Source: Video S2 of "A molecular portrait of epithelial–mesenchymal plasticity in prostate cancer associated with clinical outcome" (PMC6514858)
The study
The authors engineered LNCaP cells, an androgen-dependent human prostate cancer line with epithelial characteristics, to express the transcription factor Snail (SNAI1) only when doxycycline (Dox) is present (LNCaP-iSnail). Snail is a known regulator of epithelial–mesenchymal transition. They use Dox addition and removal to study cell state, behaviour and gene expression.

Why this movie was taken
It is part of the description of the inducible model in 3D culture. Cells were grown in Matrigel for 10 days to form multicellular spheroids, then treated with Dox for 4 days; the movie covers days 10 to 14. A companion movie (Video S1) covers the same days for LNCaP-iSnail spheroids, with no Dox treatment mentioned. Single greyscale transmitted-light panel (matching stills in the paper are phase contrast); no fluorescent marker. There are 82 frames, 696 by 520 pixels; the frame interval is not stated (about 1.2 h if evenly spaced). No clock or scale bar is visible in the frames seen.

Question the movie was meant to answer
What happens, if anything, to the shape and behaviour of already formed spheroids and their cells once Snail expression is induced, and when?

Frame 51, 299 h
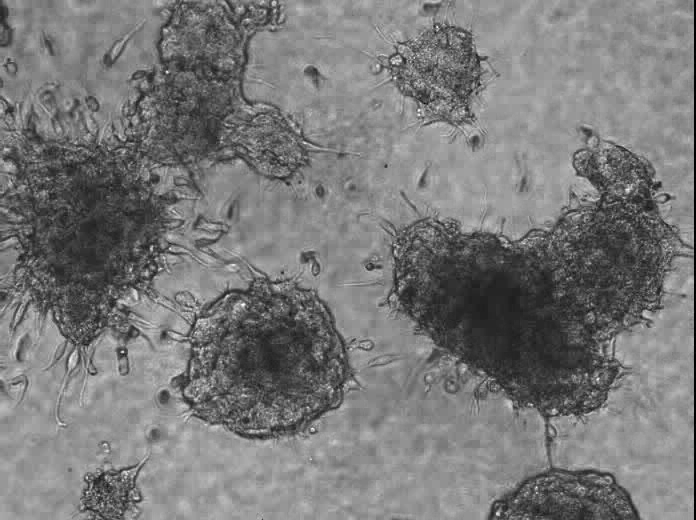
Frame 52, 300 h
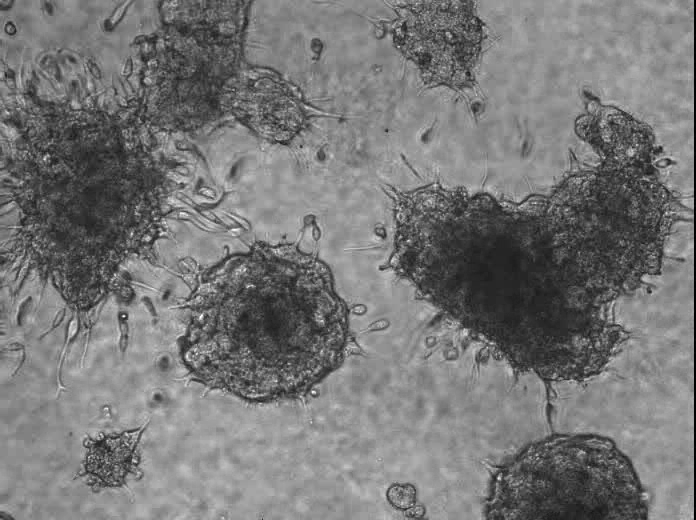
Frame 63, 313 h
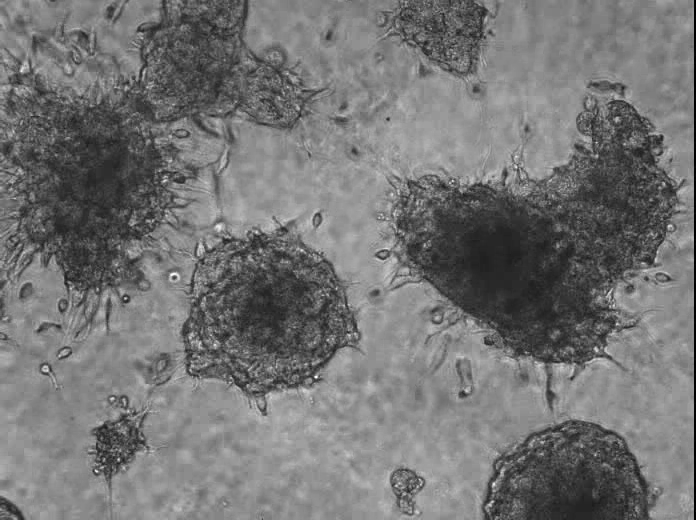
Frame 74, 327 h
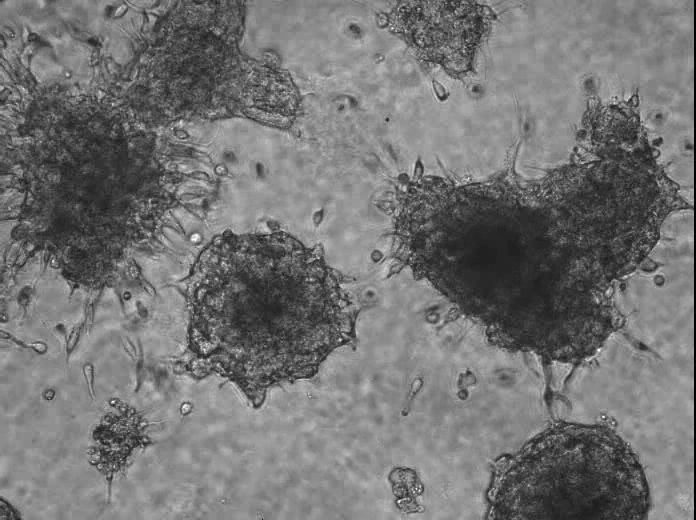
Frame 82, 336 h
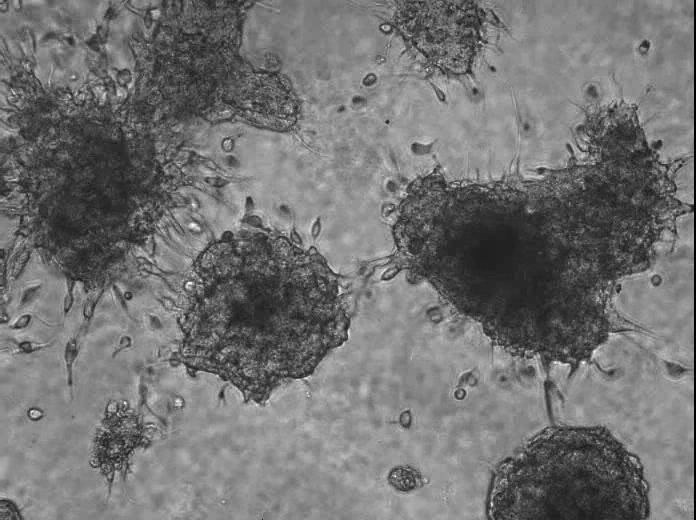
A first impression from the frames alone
A freed cell moves in a saltatory way: a distal swelling forms, the body relocates to it, and the cell rounds and later repolarises. Seen: at about 319–322 h a teardrop stands clear with a thin process pointing away from the mass. By 324–328 h the process ends in a distinct knob, so the cell looks like a dumb-bell. By 330 h the knob and process are gone, and a single compact cell sits about where the knob was. It is a smooth ball at 332 h and small and pointed again at 336 h. Established: classical mesenchymal crawling keeps a broad anchored front. A swelling in the leading process followed by a jump of the nucleus is typical of migrating neurons and has been described for some cells in confining 3D matrix. Inference: the stretched cell may push cytoplasm or nucleus through a thin process in one step, with rounding as a normal phase of the cycle. Net travel would then come in bursts, which might explain why other freed cells in the notes alternately stretch, shorten and stall. Alternatives are pre-mitotic rounding without completed division, early death, or detachment of the front with elastic recoil towards the tip.

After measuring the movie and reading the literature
A freed cancer cell draws up to its anchored tip
One prostate cancer cell freed from its cluster put out a thin arm whose dark tip stayed nearly in place, moved its body along the arm over several hours with one larger last step, sat as a ball for a few hours and then put out a new arm.

What is untested comes first. The movie has no nuclear, actin or adhesion marker, no depth information and about 1.2 h between frames, so the driving force and any jump lasting minutes cannot be tested. Not every freed cell was tracked.

After Snail induction, cells leave preformed LNCaP spheroids. The first reader picked one teardrop cell and proposed that it moves in jumps, a swelling forming ahead and the body relocating to it.

The sequence is real for that cell. It is one object in every frame from 68 to 82. A thin process points away from the mass. Its tip stays within about 8 pixels while its dark area grows from 10 to 71 pixels by frame 76, ending as a foot across the process. The cell is compact there at frame 77, a ball at 78-80, and pointed again with a side process at 81-82.

'Jump' is partly right. The body crept in every interval from frame 69 to 76, then made one step of 17 pixels, a third of the trip and 2.7 times the largest reliable earlier step, and stalled. The foot is smaller than a cell and the bright body stays separate until frame 76. I favour a cell drawing itself to an anchored tip, with a faster final release. Rounding did not end in division or visible death, although the movie stops soon after.

Recurrence is limited. Of five freed cells followed, one is measured through the whole sequence. An upper-right cell looks similar by eye (frames 72-82). A lower-left cell rounds and reverses direction, but its body relocates in abrupt steps up to 19 pixels, which speaks for jumps. A cell in the neighbouring pair shows a dark tip with the body closing in, without a ball stage (frames 58-66). A fifth travels without rounding (frames 64-69). One neighbouring ball stays round for ten frames. Video S1 showed no such sequence in three tracked objects, but is a weak control.

The paper scores protrusions and dissociated cells and, in the text, Figs 1 and 3 and supplement legends, does not describe single-cell movement. Fig S2 images could not be opened. Elongation, attachment, body translocation and rear release in 3D matrix are already described (PMC3857815), as is saltatory movement with nuclear rounding (PMC6627020). What remains is a good example in a new cell model, and an open question: does the rounded pause reset direction? Imaging at 5-10 minutes with a nuclear marker would answer it.

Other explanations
1) Saltatory movement with a fast jump of the body, neuron-like or driven by confinement (about 0.2). For: the 16.9 px last step, rounding afterwards, and abrupt one-interval relocations of the lower-left cell. Against: gradual approach for seven intervals; the knob is a flat dark foot at the far tip, with the bright body still separate at frame 76. The nuclear part is untestable here.

2) Loss of adhesion with elastic recoil towards the tip (about 0.1 alone; it could also explain only the last step). For: sudden last step and rounding. Against: the slow prior approach.

3) Pre-mitotic rounding (about 0.02). Against: no daughters, repolarises by frame 81; the paper reports reduced S phase and Ki67 at 5 days of Dox (in monolayer-type assays, not this cell).

4) Early death (about 0.03). Against: smooth outline, new process at frames 81-82. Caution: a neighbouring ball that appears at frame 73 stays round to frame 82, and the movie ends two frames after repolarisation starts.

5) A different cell, drift or global refocus: not supported, given frame-to-frame continuity and registration.

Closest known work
Nearest: PMC3857815 (opened). Time-lapse in synthetic 3D matrix: dermal fibroblasts move by 'elongation, attachment, cell body translocation, and rear release', HT-1080 by prominent body contraction. Same cycle; other cells, matrix and 10 min frames. What is left as new: only an example in a Snail-induced LNCaP cell in Matrigel, with a rounded stall before repolarising.

PMC6627020 (opened): HT1080 saltatory locomotion in confinement, rear release with fast forward pushing and nuclear rounding. Same slow-then-fast pattern; the nucleus was imaged there.

PMC3534040 (opened): EMT-induced and Snail-introduced carcinoma cells extend long microtubule-based protrusions in collagen gel. Same processes; no travel cycle in the passages read.

PMC6089916 (opened): leading protrusions of HT1080 in collagen are denser than side or retracting ones. Resembles the dark tip; no ball stage in the passages read.

PMC11790904 (opened): neurons alternate process extension and somal translocation. Similar order; neurons.

PMC4039230 (opened): LNCaP, PC3 and other lines become round under protease inhibitors. Same shapes; a drug-induced switch.

PMC7480866 (title and abstract only): push-pull model.

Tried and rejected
Whole-cell threshold segmentation leaked into halo and was rejected. The bright-body tracker failed for frames 67-71, so a local energy-weighted centroid was used. The lower-left track is hand-seeded and descriptive; its identity through frames 70-73 is probable, not certain. A claim that freed cells generally move by repeated cycles was dropped: only 1 of 5 is measured through the sequence and no cell is measured through two clean cycles. Not run: tracking of all freed cells, a frequency, and a measured tip-and-body track for the upper-right cell. Stage shifts at frames 50-53 precede the event.

